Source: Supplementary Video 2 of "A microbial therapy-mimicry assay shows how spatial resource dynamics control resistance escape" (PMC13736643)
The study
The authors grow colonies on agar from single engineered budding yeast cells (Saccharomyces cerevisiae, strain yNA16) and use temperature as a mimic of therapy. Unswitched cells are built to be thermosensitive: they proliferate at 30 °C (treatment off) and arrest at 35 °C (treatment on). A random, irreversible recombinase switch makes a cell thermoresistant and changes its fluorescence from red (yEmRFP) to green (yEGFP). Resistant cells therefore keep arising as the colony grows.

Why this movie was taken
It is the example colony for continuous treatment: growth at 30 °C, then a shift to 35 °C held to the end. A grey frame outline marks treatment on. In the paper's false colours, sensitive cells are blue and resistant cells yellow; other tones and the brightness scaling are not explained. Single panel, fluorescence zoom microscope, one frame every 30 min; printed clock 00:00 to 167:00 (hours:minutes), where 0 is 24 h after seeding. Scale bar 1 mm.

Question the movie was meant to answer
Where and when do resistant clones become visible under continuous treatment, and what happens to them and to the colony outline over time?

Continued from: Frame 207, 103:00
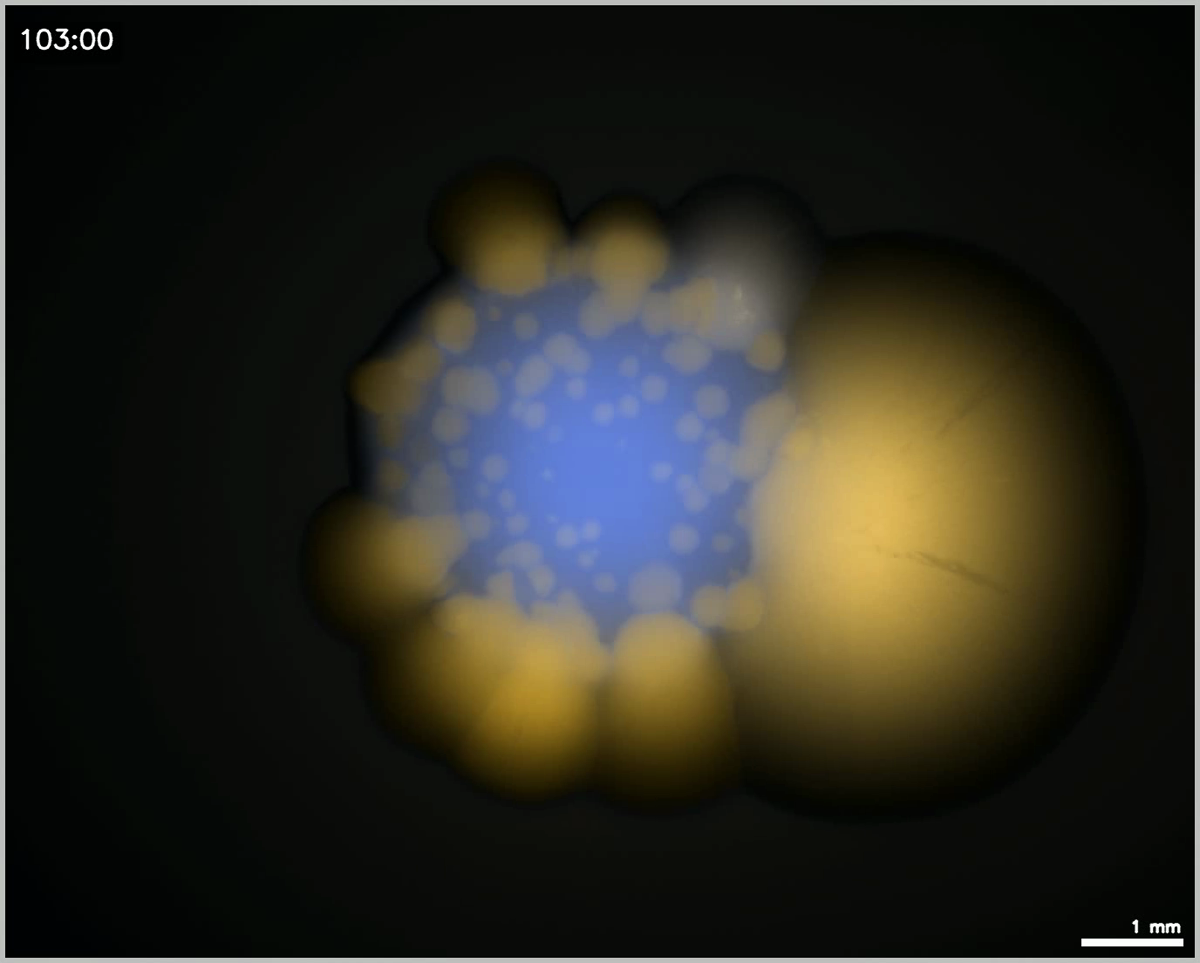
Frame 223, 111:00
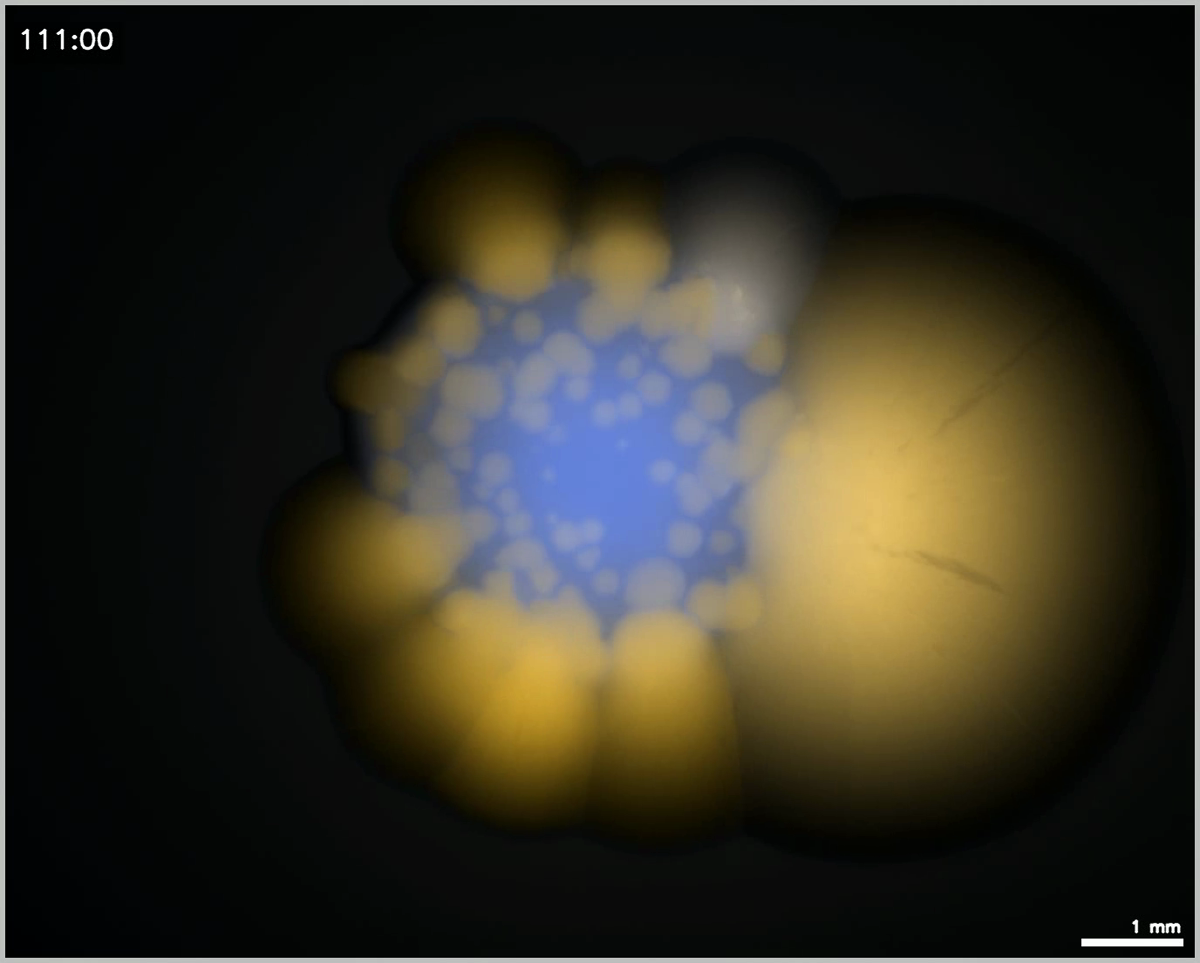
Resistant lineages keep spreading over open agar, but the first lobe's lead in speed is shrinking. Its front gains about 0.35 to 0.4 mm in 8 h, 45 to 50 µm per hour instead of just under 60, and it widens from about 5.8 to 6.5 mm. The upper-left, left and pale lobes also advance near 40 to 50 µm per hour. The first lobe's slowing may reflect nutrient depletion or drying of the agar, although its dim edge limits precision.

Neighbours increasingly decide who gets space. The top-middle clone still lengthens, but the lobes beside it now flare outward and narrow its outlet. On the left rim, a small late clone now clearly protrudes by about 0.2 mm beyond a nearly static sensitive edge, so lineages are still escaping.

Inside the core, clones keep enlarging: sensitive cells fall from about half to two fifths of the area within 1.6 mm of the centre, and neighbouring clones begin to touch. The first lobe's inward border barely moves, so small clones amid sensitive cells gain more there than the large lobe's own rear. The sensitive core persists, though its signal cannot show whether its cells remain viable.

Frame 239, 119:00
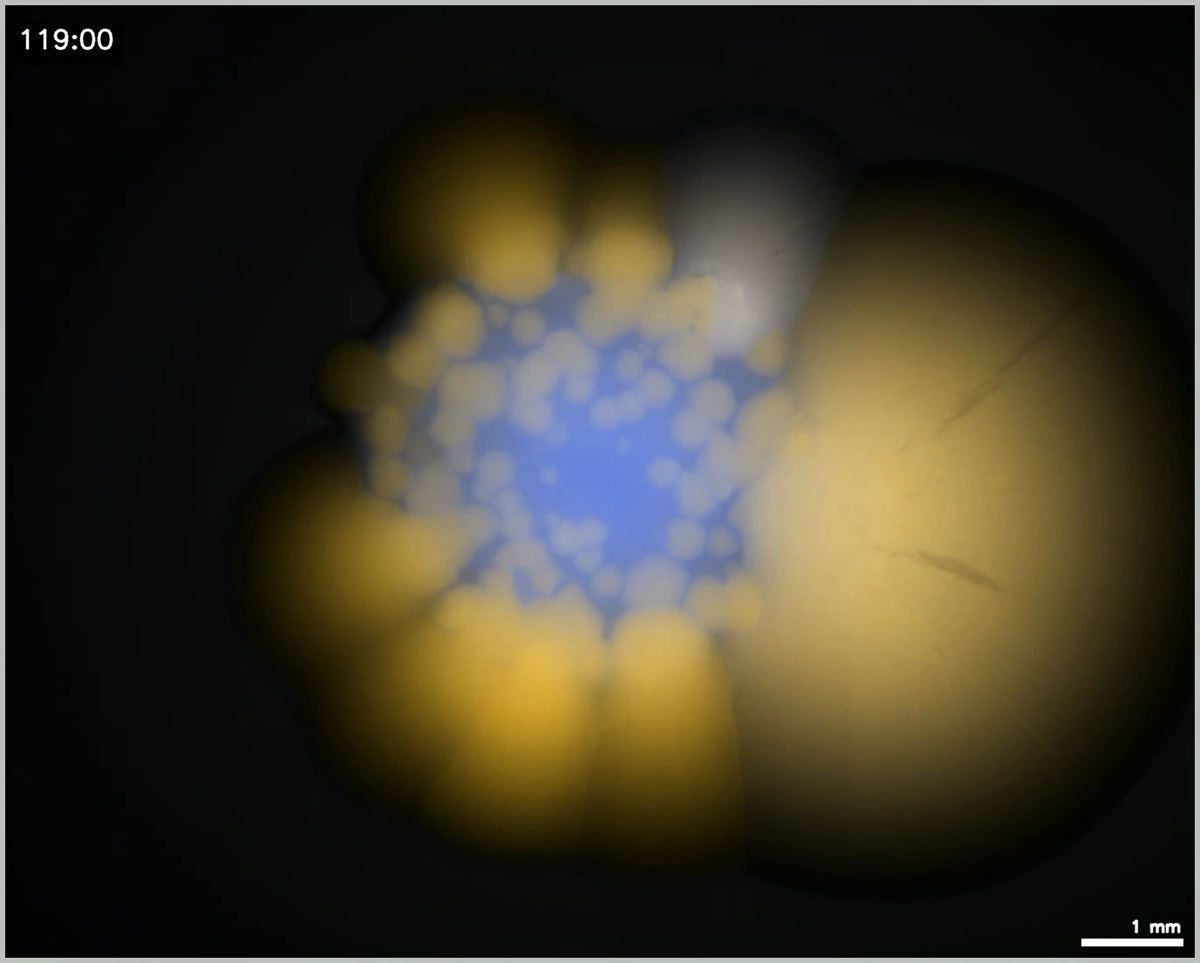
Resistant lineages still expand over open agar, but growth is slowing around the colony, not just in the first lobe. That lobe widens from about 6.5 to 7.2 mm, roughly 45 µm per hour at each flank, and its farthest front leaves the field. The left, upper-left and pale lobes advance about 40 to 45 µm per hour. Slowing in separate lineages together points to a shared limit, probably falling nutrients or drying agar.

The late clone on the left rim gains only about 0.15 mm while larger lobes close in on both sides, so late escape leaves it little territory. The top-middle clone's outlet narrows further.

Interior clones keep enlarging and many merge, cutting sensitive cells to about a third of the area within 1.6 mm of the centre and thinning the strips between clones, while the very centre stays mostly sensitive.

The first lobe's inner part continues to pale, gaining sensitive-channel signal relative to yEGFP, while the lower lobes in the same frames keep their tone. Display scaling would affect both, so the change belongs to this lobe. Ageing cells' autofluorescence, a thicker or older cell layer, or changed reporter levels could contribute; reversion is not expected, because the switch is irreversible.

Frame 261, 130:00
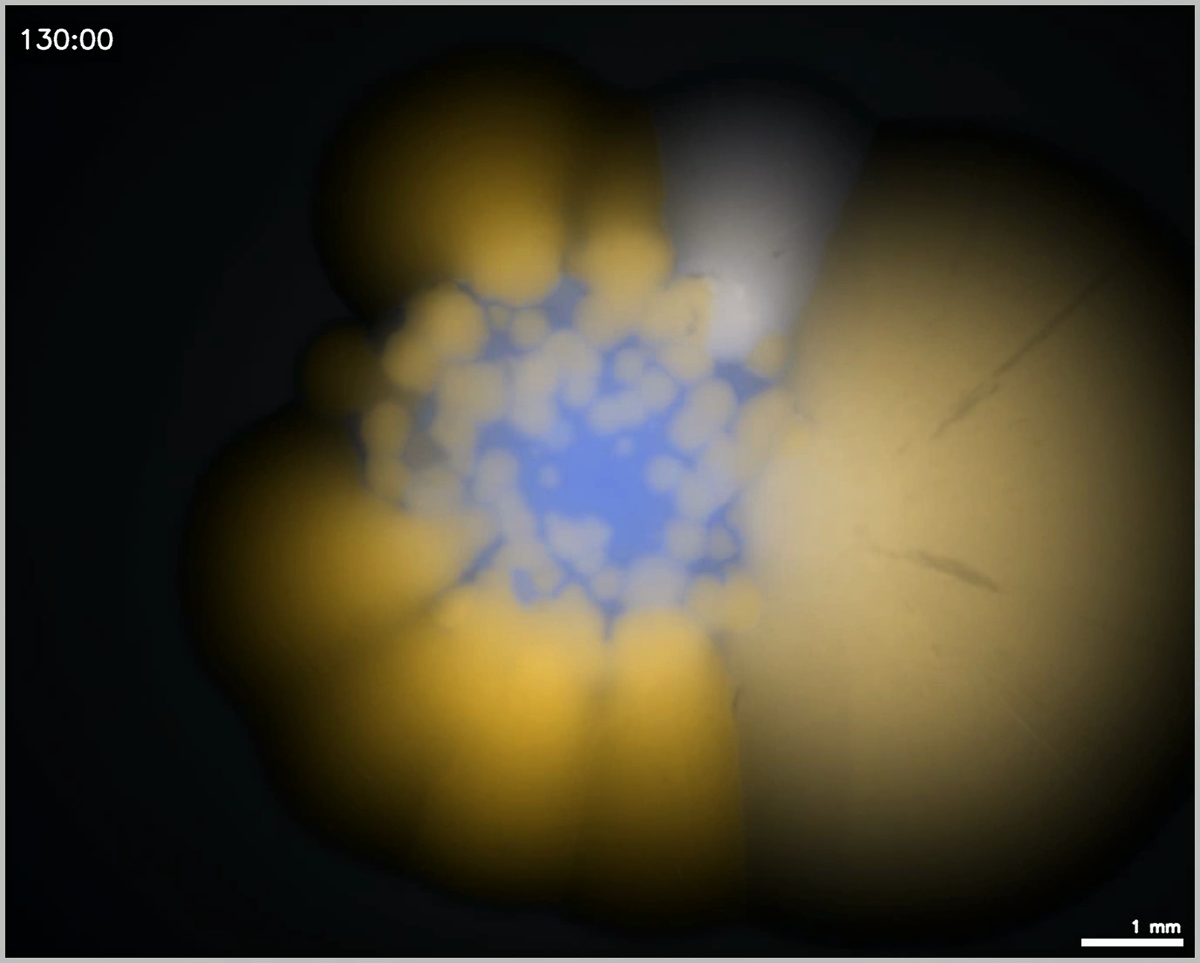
Resistant lineages still expand all around the colony, but the shared slowdown deepens. The upper-left and left lobes now advance about 40 µm per hour and the pale lobe and the first lobe's flanks about 35 to 40, taking the first lobe from roughly 7.2 to 8 mm wide. Slowing in separate lineages again fits falling nutrients or drying agar.

The late left-rim clone gains under 0.2 mm in 11 h as both neighbours outrun it, and the upper-left lobe spreads over nearby rim, further shrinking the sensitive edge facing open agar.

Interior clones enlarge and merge, breaking the sensitive core into strips and islands around a central patch about 1 mm wide; sensitive cells now hold about a quarter of the area within 1.6 mm of the centre. The few isolated central clones are only about 0.15 to 0.2 mm wide.

The first lobe's paling extends outward, with a sharp border against the lower lobe, which keeps its tone. In another continuously treated colony of the study, both early-escaping lobes pale in the same way and later ones do not. Paling therefore seems tied to early escape, or to a type of clone that emerges early, rather than to a peculiarity of this one lineage or to display scaling.

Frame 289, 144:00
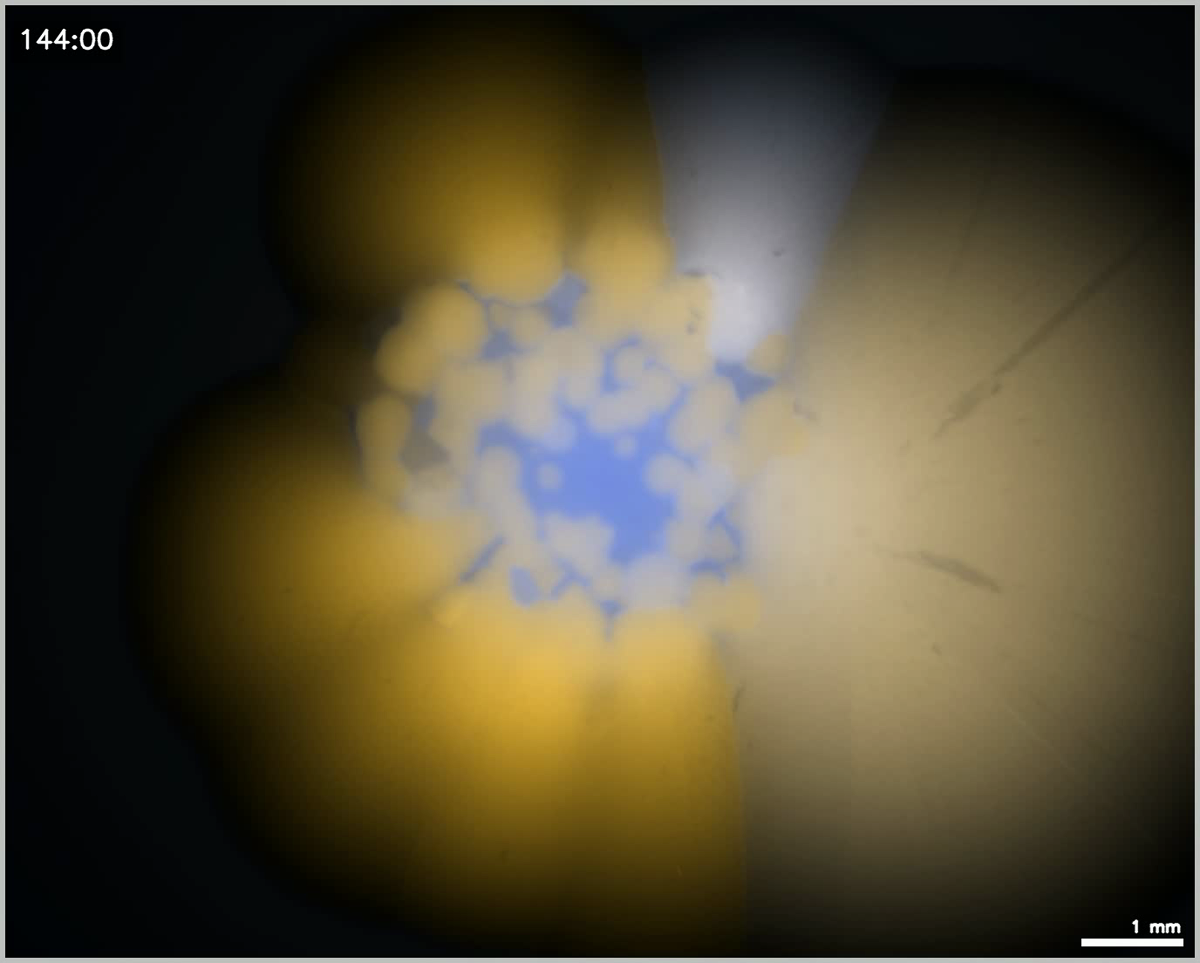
Resistant lineages keep pushing outward together, and the late escapers are being shut out. The left lobe advances about 0.5 mm in 14 h, 35 to 40 µm per hour, with the pale lobe and the first lobe's visible upper flank similar and the upper-left lobe at about 30 to 39. The slowdown is therefore slight now and shared, fitting gradual nutrient loss or drying agar; dim edges limit precision.

Borders between lobes stay put behind the front and lengthen only at the tip, so they record earlier competition. The pale lobe flares outward, squeezing the top-middle clone. The left-rim clone gains at most about 0.2 mm as its neighbours close around its outlet.

Interior clones now enlarge only slowly, and the central sensitive patch is still about 1 mm wide, so cells there are probably starved as well as crowded.

The pale lobe shifts gradually toward the sensitive-channel tone and the first lobe also looks greyer, while the lower lobes hardly change in the same frames. Scaling alone cannot do that, so these lobes really differ from the others in reporter balance, whatever the cause.

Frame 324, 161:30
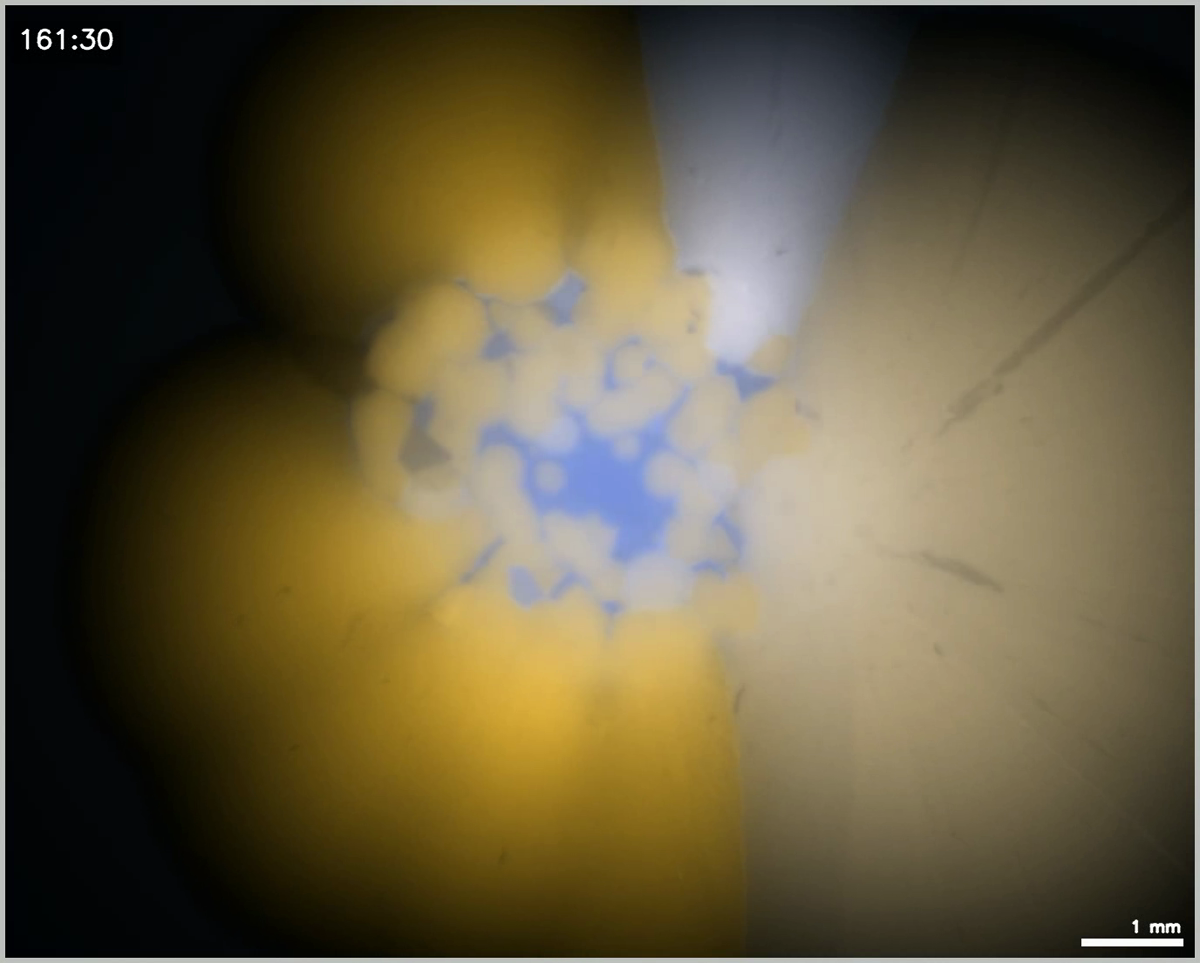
Resistant lineages still divide at the outer fronts, though slowly, while the crowded core is almost frozen. The left lobe gains about 0.6 mm in 17.5 h, near 35 µm per hour, and the upper-left lobe and the first lobe's upper flank gain nearer 25 to 35. The slowdown has therefore largely levelled off, perhaps because the fronts still reach fresh agar that supplies nutrients at a reduced rate. The pale lobe's tip leaves the field.

The upper-left and left lobes meet beyond the late left-rim clone by about 155:00 to 158:00, sealing it off from open agar and leaving it as a short wedge. Established borders stay fixed, consistent with resistant cells behind the front barely moving.

Interior clones still widen slightly; the small isolated ones near the centre reach about 0.25 mm. Sensitive cells persist in the central patch and islands, about a fifth of the area within 1.6 mm of the centre. Thus heat stops sensitive growth but does not clear those cells, whose viability remains unknown. In related yeast colonies, even dead cells keep their structure and free no space (PMC9789051).

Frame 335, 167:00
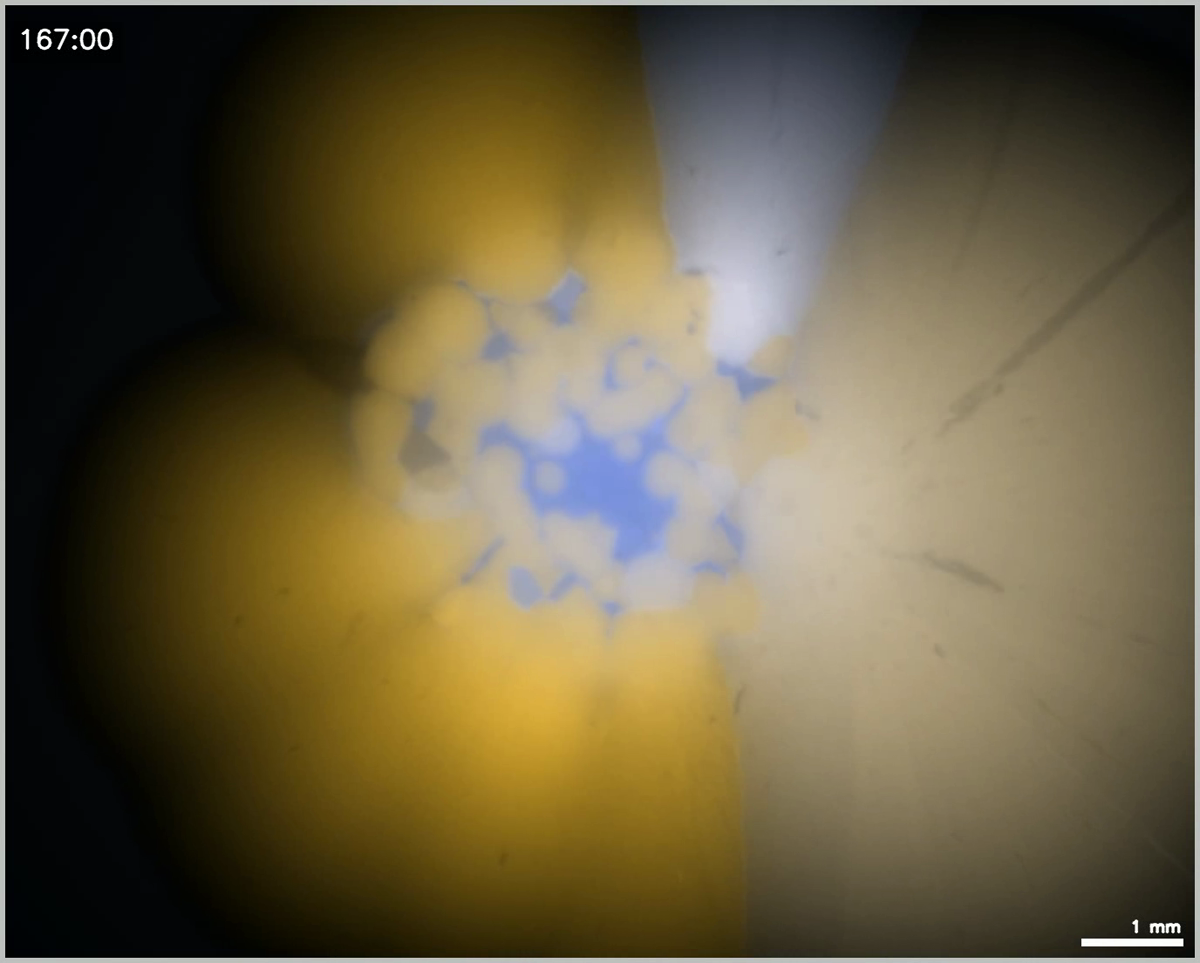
Resistant cells are still dividing at the outer fronts as the movie ends, more than six days into imaging and with the heat never lifted. The left and upper-left lobes each advance about 0.15 to 0.2 mm in 5.5 h, roughly 30 to 40 µm per hour. That matches the previous interval within the limits of their dim edges, so the slowdown has levelled off rather than become a second arrest.

The core is unchanged: interior clones, lobe borders, the central sensitive patch and its islands all stay in place. Sensitive cells therefore persist, though whether they could regrow is untested.

Over the whole movie, the clones that grew large early arose just inside the rim, and the first to escape took the largest share of territory. Dozens more surfaced later through most of the core. Clones that escaped later became wedges or were enclosed, while deep ones stayed individually small but together took over most of the core. Heat stopped sensitive expansion, but the arrested cells only delayed resistant lineages, which turned a round colony into a lobed one. Early position and timing probably mattered more than intrinsic growth differences.

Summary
Unswitched yeast divide at 30 °C and arrest at 35 °C, while rare, irreversible switches found thermoresistant lineages. The colony grew from about 0.8 to 3.8 mm by 20:30, roughly 70 µm per hour at each edge. After treatment began at 18:00, the edge kept its pace until about 21:00, then sensitive growth faded and the outline stalled near 4.5 mm after about 35:00; the study's untreated colony kept expanding. One resistant clone just inside the rim, barely visible by 36:00, widened among arrested neighbours, bulged through the rim by 51:00 and then advanced about three times faster per edge, near 60 µm per hour. Space and nutrients probably held it back before. Many more clones surfaced from about 50:30. Rim clones escaped from about 81:00, competed along nearly fixed borders and slowed together to about 30 to 40 µm per hour. Interior clones stayed individually small but kept enlarging and merging: sensitive cells fell from about half of the area within 1.6 mm of the centre at 92:00 to about a fifth at the end, leaving a central patch and islands.

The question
The movie answers this clearly for escape and outline, and partly for origin. The earliest detectable speck, probably a resistant clone, lay deep beside one streak from about 24:00 and stayed tiny for more than a day. The first clone to become clear lay just inside the rim, barely visible by 36:00, distinct by 39:00 and unmistakable at 46:30. Others followed from about 50:30, first mostly in a peripheral ring (67:30), then by the dozen through most of the core (92:00). The first rim clone escaped at about 50:00 to 51:00 and took the most territory; others escaped from about 81:00, turning a round colony into a lobed one (111:00, 167:00). Late escapers were squeezed, one being sealed off by about 155:00 to 158:00, and interior clones merged around sensitive remnants. First visibility is not the switching time: depth, brightness and changing display scaling hide small clones. Several fronts leave the field after about 119:00, limiting final sizes.

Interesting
First, the upper-right lobe stayed pale from its escape, and the first lobe paled gradually, both with sharp borders, while lower lobes in the same frames kept their tone; scaling cannot explain that. In another continuously treated colony both early-escaping lobes paled alike and later ones did not, so the first lobe's paling probably goes with early escape, through age, thickness or a type of clone that emerges early. The pale lobe differs from its start and may carry weaker yEGFP, retained yEmRFP or a heat-resistance mutation without the switch. I am confident both differences are real, but not of their causes. Picking cells for raw fluorescence, switch-site sequencing and growth at 35 °C would test this.

Second, the clones first appeared as rounded patches, not long radial sectors, and surfaced over many hours. Most probably were tiny at arrest; some may have switched afterwards, since non-dividing cells might still recombine. Confidence is moderate for small starting size, low for late switching. An inducible recombinase shut off at the temperature shift would separate these.

Third, separate fronts slowed together, most clearly after about 103:00, then nearly levelled off. The untreated colony also slowed, from about 70 to below 50 µm per hour by 70 h, so gradual slowing does not require heat. Nutrient depletion is known to slow dense, non-motile populations below constant speed (PMC12919227), and drying could add to it; dim edges limit precision. Vary agar volume, glucose and humidity, and test whether fresh medium restores speed.

